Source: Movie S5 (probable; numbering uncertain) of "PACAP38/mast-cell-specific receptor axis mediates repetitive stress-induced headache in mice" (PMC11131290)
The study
The authors use repeated restraint stress, or injection of the neuropeptide PACAP38 onto the dura mater, in wild-type mice and mice lacking the mast-cell receptor MrgprB2, and test headache-like behaviour and trigeminal ganglion (TG) activity.

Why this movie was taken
It belongs to a set of in vivo recordings of the intact, surgically exposed TG in anaesthetised mice. Almost all primary sensory neurons express the calcium sensor GCaMP3 under the Pirt promoter (green, brighter when calcium rises). If it is Movie S5, the mouse is wild-type, imaged 3 h after dural PACAP38, with no external stimulus. Other movies in the set show control, stressed or MrgprB2-deficient mice, some with a 0.4 g filament or capsaicin applied to the face. Single panel, 5x objective; the methods give about 4.5 to 8.79 s per frame. No clock or scale bar is visible.

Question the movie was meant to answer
Which TG neurons, if any, change their calcium signal during the recording, when, and where in the ganglion?

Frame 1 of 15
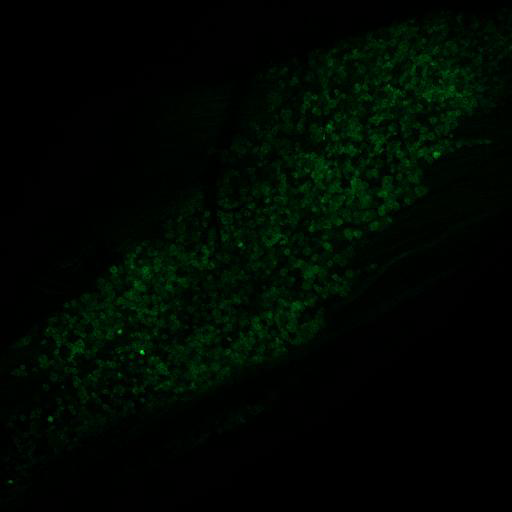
The trigeminal ganglion houses the cell bodies of the sensory neurons serving the face and the dura, thousands of them packed here into a broad band, with faint axon bundles running along its flanks. Each pseudounipolar neuron sends one axon branch to the periphery and one to the brainstem. When spikes invade the soma, voltage-gated calcium channels open and GCaMP3 brightens, then dims over seconds as calcium is pumped out or taken up into stores. Frames several seconds apart therefore report bouts of firing, not single spikes.

If this is the PACAP38 recording, the experiment asks whether neurons fire without a stimulus three hours after the peptide reached the dura. PACAP38 can activate mast cells through MrgprB2, and their mediators could sensitise meningeal endings; it may also act on neurons or vessels directly.

At present most of the ganglion looks quiet. Most somata show only dim resting fluorescence, many as rings because GCaMP3 is largely excluded from the nucleus. A dark branching track between them is probably a blood vessel. A few scattered neurons are much brighter, most strikingly one small soma in the left half of the ganglion. They may be firing, or may hold steadily high calcium or more sensor; one frame cannot separate these.

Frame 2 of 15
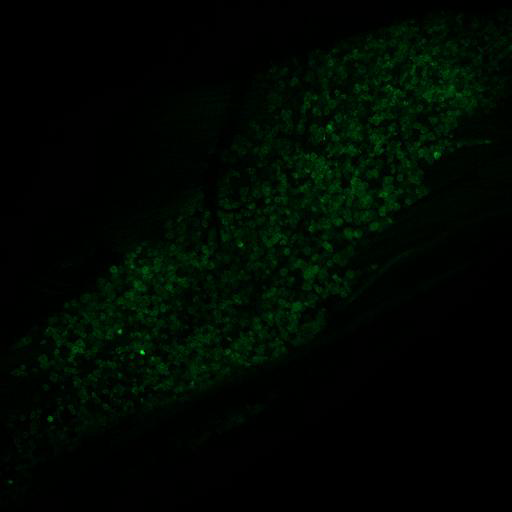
No neuron clearly starts or stops a calcium response over this interval. The few bright somata seen at the start, including the small one in the left half of the ganglion and the one at the edge beside an axon bundle, are still bright at about the same level. A single short burst would probably have begun to fade if several seconds have passed, so their persistence leans toward steadily raised calcium, continued firing or simply more sensor; two frames cannot decide between them.

The surrounding neurons keep their dim, ring-like resting signal. Slight differences in sharpness and brightness are spread across neighbouring cells, as expected from a small focus shift or image noise rather than shared firing. So far, the ganglion shows no sign of neurons being recruited together, though isolated spikes could be too small for GCaMP3 to report here.

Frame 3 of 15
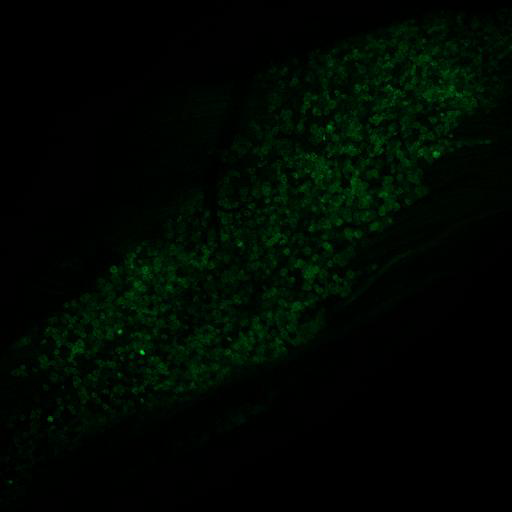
The ganglion remains at rest, with no neuron clearly starting or ending a calcium response. The small bright soma in the left half and the one beside the axon bundle hold their signal for a third frame. This weakens the idea of a single brief burst, but still leaves sustained firing, steadily high calcium or more sensor.

Elsewhere, the somata keep their sharpness and resting signal, while an axon bundle along the flank remains about a tenth brighter than in the first frame and is easier to follow. A slight movement of the tissue, perhaps from breathing, explains this better than firing, because a responding neuron should brighten against its neighbours. If this is the PACAP38 recording, any ongoing activity is so far either sparse or too weak for GCaMP3 to show at this scale.

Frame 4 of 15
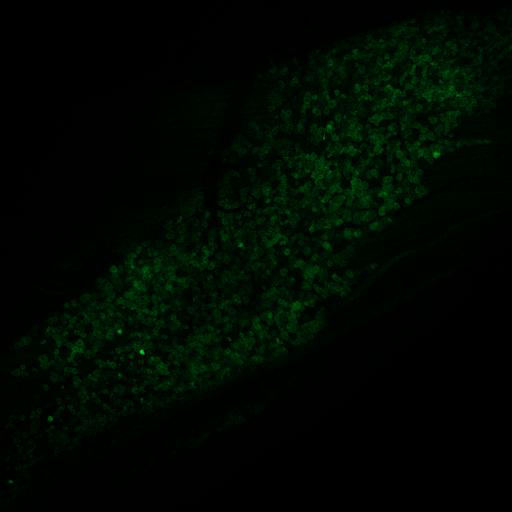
The ganglion still shows no clear calcium response. A couple of somata near its lower margin look slightly brighter than before, but a cluster a little further along the same margin looks dimmer, and neither change exceeds the drift in neighbouring cells. They are worth following, but are not yet evidence of firing.

The axon bundle on that flank, easier to see in the last frame, has faded again by about an eighth, while the somata in general keep their sharpness. This reversal supports the earlier reading that the tissue is moving slightly rather than the axons carrying a calcium signal.

The small bright soma in the left half and the one beside the other axon bundle remain bright. Firing that starts and stops would probably have made them fluctuate by now, so high sensor content or steadily raised calcium becomes somewhat more likely, although regular sustained firing could also hold GCaMP3 at a plateau.

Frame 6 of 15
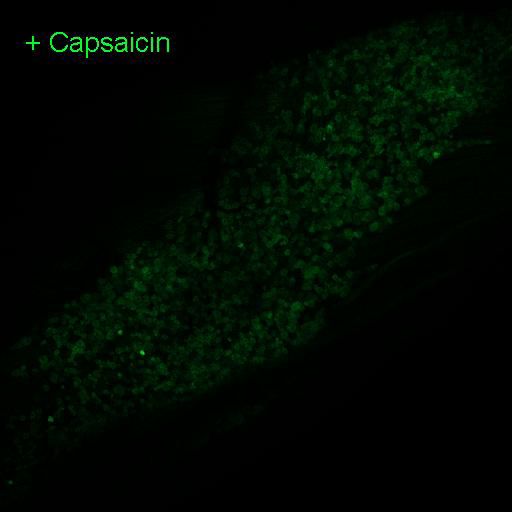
Capsaicin has now been added, according to a label that appears in frame 5, but no trigeminal neuron clearly answers it by frame 6. This corrects the earlier working assumption of an unstimulated PACAP38 recording: the first four frames are better read as a baseline, and whether the mouse is control, stressed or MrgprB2-deficient remains unknown.

Capsaicin opens TRPV1, a cation channel carried by a subset of mostly small-diameter nociceptors. If it was applied to the face, as elsewhere in this set, it must first reach nerve endings in the skin, depolarise them and send spikes back to the ganglion. A lag is possible but not inevitable: in another capsaicin recording of this set, about ten somata brighten in the very frame in which the label appears, driven by the drug or by the act of applying it.

Here, no such group lights up. The surrounding somata keep their resting brightness and sharpness, and the few bright neurons present at baseline persist, so their signal cannot be credited to capsaicin.

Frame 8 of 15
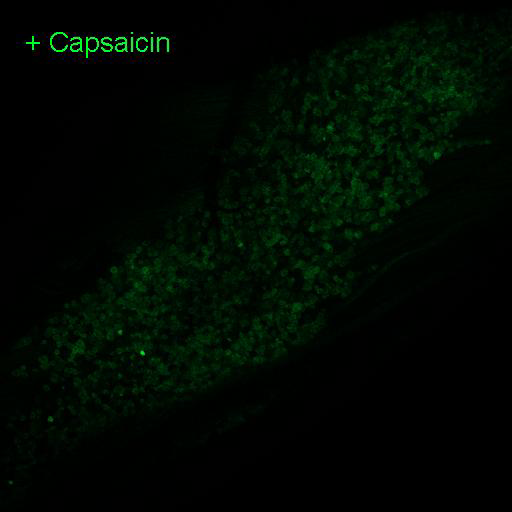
The ganglion still shows no clear capsaicin response by frame 8, three frames after the label first appeared. No soma rises from rest and stays brighter than its neighbours. The small bright neuron in the left half persists, and the one beside the axon bundle looks slightly broader but no brighter at its peak, as expected if the tissue moves slightly rather than if calcium enters the cell.

Conduction is unlikely to cause a delay: even slow C-fibres, at roughly a metre per second, would carry spikes from face to ganglion in well under a second. If capsaicin was put on or into facial skin, a slower step could be its spread to TRPV1-bearing endings and their depolarisation to threshold. Another capsaicin recording of this set shows somata brightening within the label's first frame, however, so slow spread is not a general rule. The responding neurons may instead be few, lie below the imaged surface or fire too weakly for GCaMP3 to report. Weak sensitisation could also contribute, but with the mouse's condition unknown, this silence cannot be assigned to treatment or genotype.

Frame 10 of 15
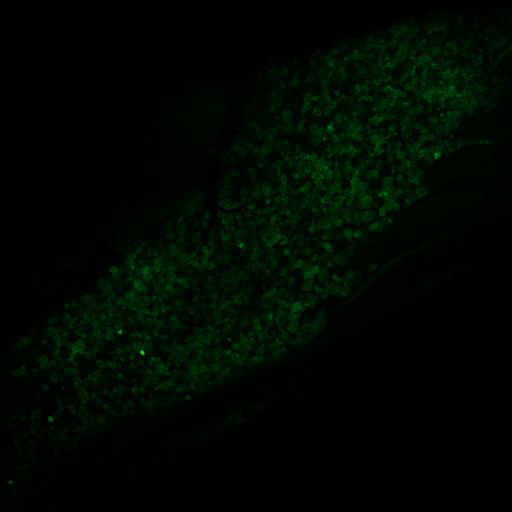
A small neuron at the lower margin of the ganglion's left half now brightens, giving the first convincing calcium rise of the recording. It is barely distinguishable through frame 8 and only slightly raised in frame 9, then stands out as a compact soma in frame 10 at roughly twice its earlier signal. It remains dim compared with the bright baseline neurons, while the tissue around it does not change, so this is a rise in one cell rather than a regional shift.

Calcium entry during a burst of spikes is the simplest reading. It comes about 23 to 44 s after the capsaicin label at the stated frame rates. The label is gone from frame 9, but this need not mark the end of exposure: capsaicin is lipophilic and would probably linger around TRPV1-bearing endings. A late response is therefore possible, and spontaneous firing equally so.

A soma beside the dark, vessel-like track also looks slightly brighter in frame 10, but within the range it has shown before. The small bright neuron in the left half and the one beside the axon bundle persist as at baseline. A large synchronous nociceptor volley looks unlikely in the imaged layer, although a brief burst between frames, or firing in deeper cells, could be missed.

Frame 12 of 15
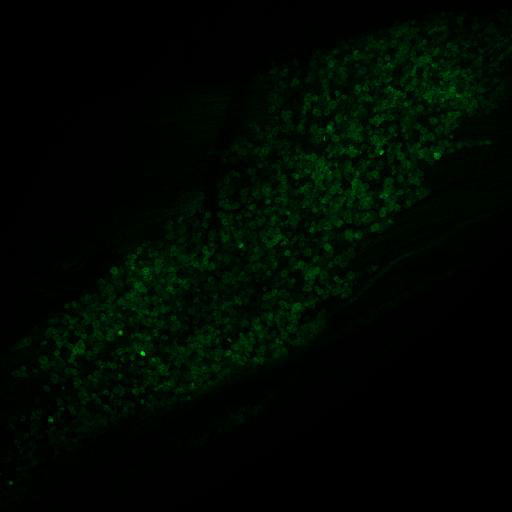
A single small neuron now gives the strongest calcium rise so far. It lies in the right half of the ganglion, about eight soma widths inward from the persistently bright neuron beside the axon bundle. It does not stand out in frame 11, then nearly doubles its signal in frame 12, while its neighbours stay dim. Calcium entry during a burst of spikes would produce such a one-cell jump within one frame interval. The neuron at the lower margin, which rose in frame 10, peaks in frame 11 and starts to dim in frame 12, a course that fits calcium entry followed by clearance.

The new cell's small profile and its appearance after the capsaicin label would fit a TRPV1-bearing nociceptor. At the stated frame rates it comes roughly 30 to 60 s after the label, which could suit slow capsaicin spread to endings, but spontaneous firing is equally possible. The tissue also shifts slightly in frame 12, by less than a tenth of a soma's width. The surrounding cells keep their sharpness, so a cell simply moving into focus is less likely.

The candidate beside the vessel-like track does not brighten further, which weakens it. The two active neurons lie far apart and no group is recruited.

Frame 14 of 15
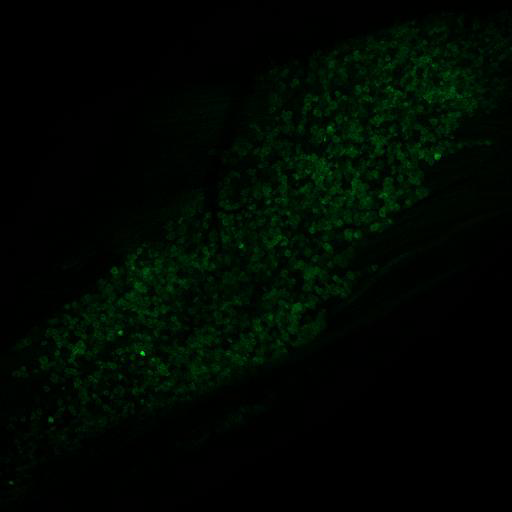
The neuron that flashed in the right half of the ganglion is back among its dim neighbours by frame 13 and stays there in frame 14, so its signal stood out for a single frame. The tissue keeps the slightly shifted position it took in frame 12, yet the cell is no longer bright, so that shift alone does not explain the flash. A short burst is the simplest reading, with calcium entering through voltage-gated channels and clearing within one frame interval. The neuron at the lower margin behaves differently: it dims step by step through frames 13 and 14, as calcium would after a longer or stronger burst.

The brevity of the first response does not settle its cause. In dorsal root ganglion explants bathed in capsaicin, calcium signals mostly last over a minute (PMC7961361), but in another capsaicin recording of this set most somata that brighten with the label are back near rest one frame later. Other recordings of the set also show one-frame flashes before any stimulus, so sparse spontaneous firing fits at least as well.

No other neuron clearly joins in, and the neuron in the left half stays bright as at baseline. The imaged layer therefore shows no coordinated capsaicin response so far.

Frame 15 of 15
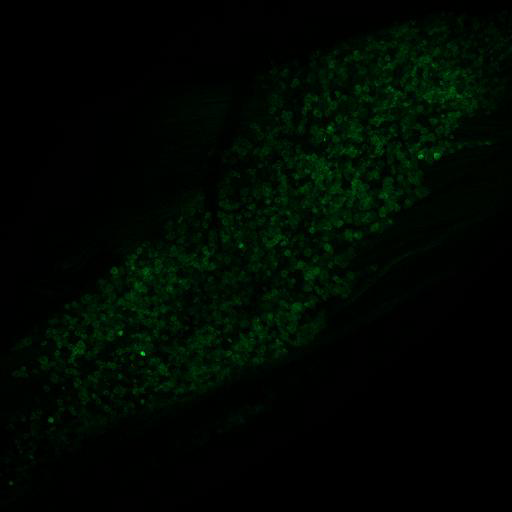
A small neuron about two soma widths inward of the persistently bright soma beside the axon bundle jumps to nearly twice its resting signal, almost matching that soma's brightness. It is not the cell that flashed in frame 12, which lies five to six soma widths further inward and stays dim here. Calcium entry during a burst of spikes is again the simplest explanation. The bright soma nearby does not brighten, so the change is not a regional rise. The tissue hardly moves between frames 14 and 15 and the surrounding somata stay equally sharp, so a shift into focus is unlikely. The neuron at the lower margin is almost back to its resting level.

Three different neurons have now brightened after the capsaicin label, one after another rather than together. A weak, scattered TRPV1-driven discharge remains possible, but four baseline frames are too few to rule out slow spontaneous firing; in anaesthetised mice, about 4% of dorsal root ganglion neurons show spontaneous calcium transients (PMC6625980). The recording ends before this last rise can be seen to fade. The imaged layer shows sparse single-cell activity and no coordinated recruitment, and the mouse's condition remains unknown.

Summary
Trigeminal neurons carry signals from face and dura to the brainstem. When spikes invade their somata, calcium enters and GCaMP3 brightens. Over frames 1–4 the ganglion rests: most somata are dim and a few small ones stay bright. The capsaicin label shows from frame 5 to frame 8, yet no group of neurons answers. Capsaicin would open TRPV1 on nociceptor endings, presumably in facial skin.

Three different neurons then brighten one after another. A dim one at the lower margin rises in frame 10, about 41–79 s into the movie and 23–44 s after the label appears; it peaks in frame 11 and fades almost to rest by frame 15. A second, in the right half, nearly doubles its signal in frame 12 (50–97 s) and is back at rest in frame 13. A third, about two soma widths from the persistently bright soma at the axon bundle, nearly doubles in frame 15 (63–123 s); its decay falls beyond the recording. Times assume 4.5–8.79 s per frame, without editing.

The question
Partly answered. Three neurons show probable calcium rises: one at the lower margin of the left half (frames 10–14), and two in the right half (frames 12 and 15), the last at the margin near the axon bundle. The first is faint but followed through rise and decay; the other two rest on a single frame each, though neither coincides with a loss of sharpness and neighbouring cells do not brighten. A few fainter one-frame flickers, including one at the lower margin in a baseline frame, cannot be told from tissue movement. All three rises follow the label, but four baseline frames are too few to separate late capsaicin responses from spontaneous firing. Another capsaicin recording of the set shows about ten somata brightening in the label's first frame, so the absence of such a response here is real for the imaged layer. One-frame flashes before any stimulus in other recordings of the set favour spontaneous firing at least as much. The label contradicts the suggested unstimulated recording, and the mouse's condition is unknown, so the movie cannot show what PACAP38, stress or MrgprB2 does.

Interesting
1. Two of the three neurons lie in the same part of the ganglion and the third far from them. The ganglion is somatotopic, as shown for ophthalmic and maxillary responses in rats (PMC8989975), so a response confined to one patch of skin would be expected to cluster. The scatter leans toward independent firing, but three cells are few and confidence is low. Tracing from the treated skin, with faster imaging and a longer baseline, would test it.

2. The third neuron brightens near one that was bright from the start. In mouse pain models, neighbouring sensory neurons can fire synchronously through gap junctions involving satellite glia (reviewed in PMC8909456). Here the bright cell does not change and the delay is long, so coupling is speculative and confidence is very low. Repeated paired events that a gap-junction blocker abolishes would support it.

3. A few small somata stay bright before and after the label. I am confident that they persist, but not why: high sensor content, steady firing or calcium overload from injury are possible. A ratiometric or calcium-independent reference, nerve block with lidocaine and a viability dye would separate these.

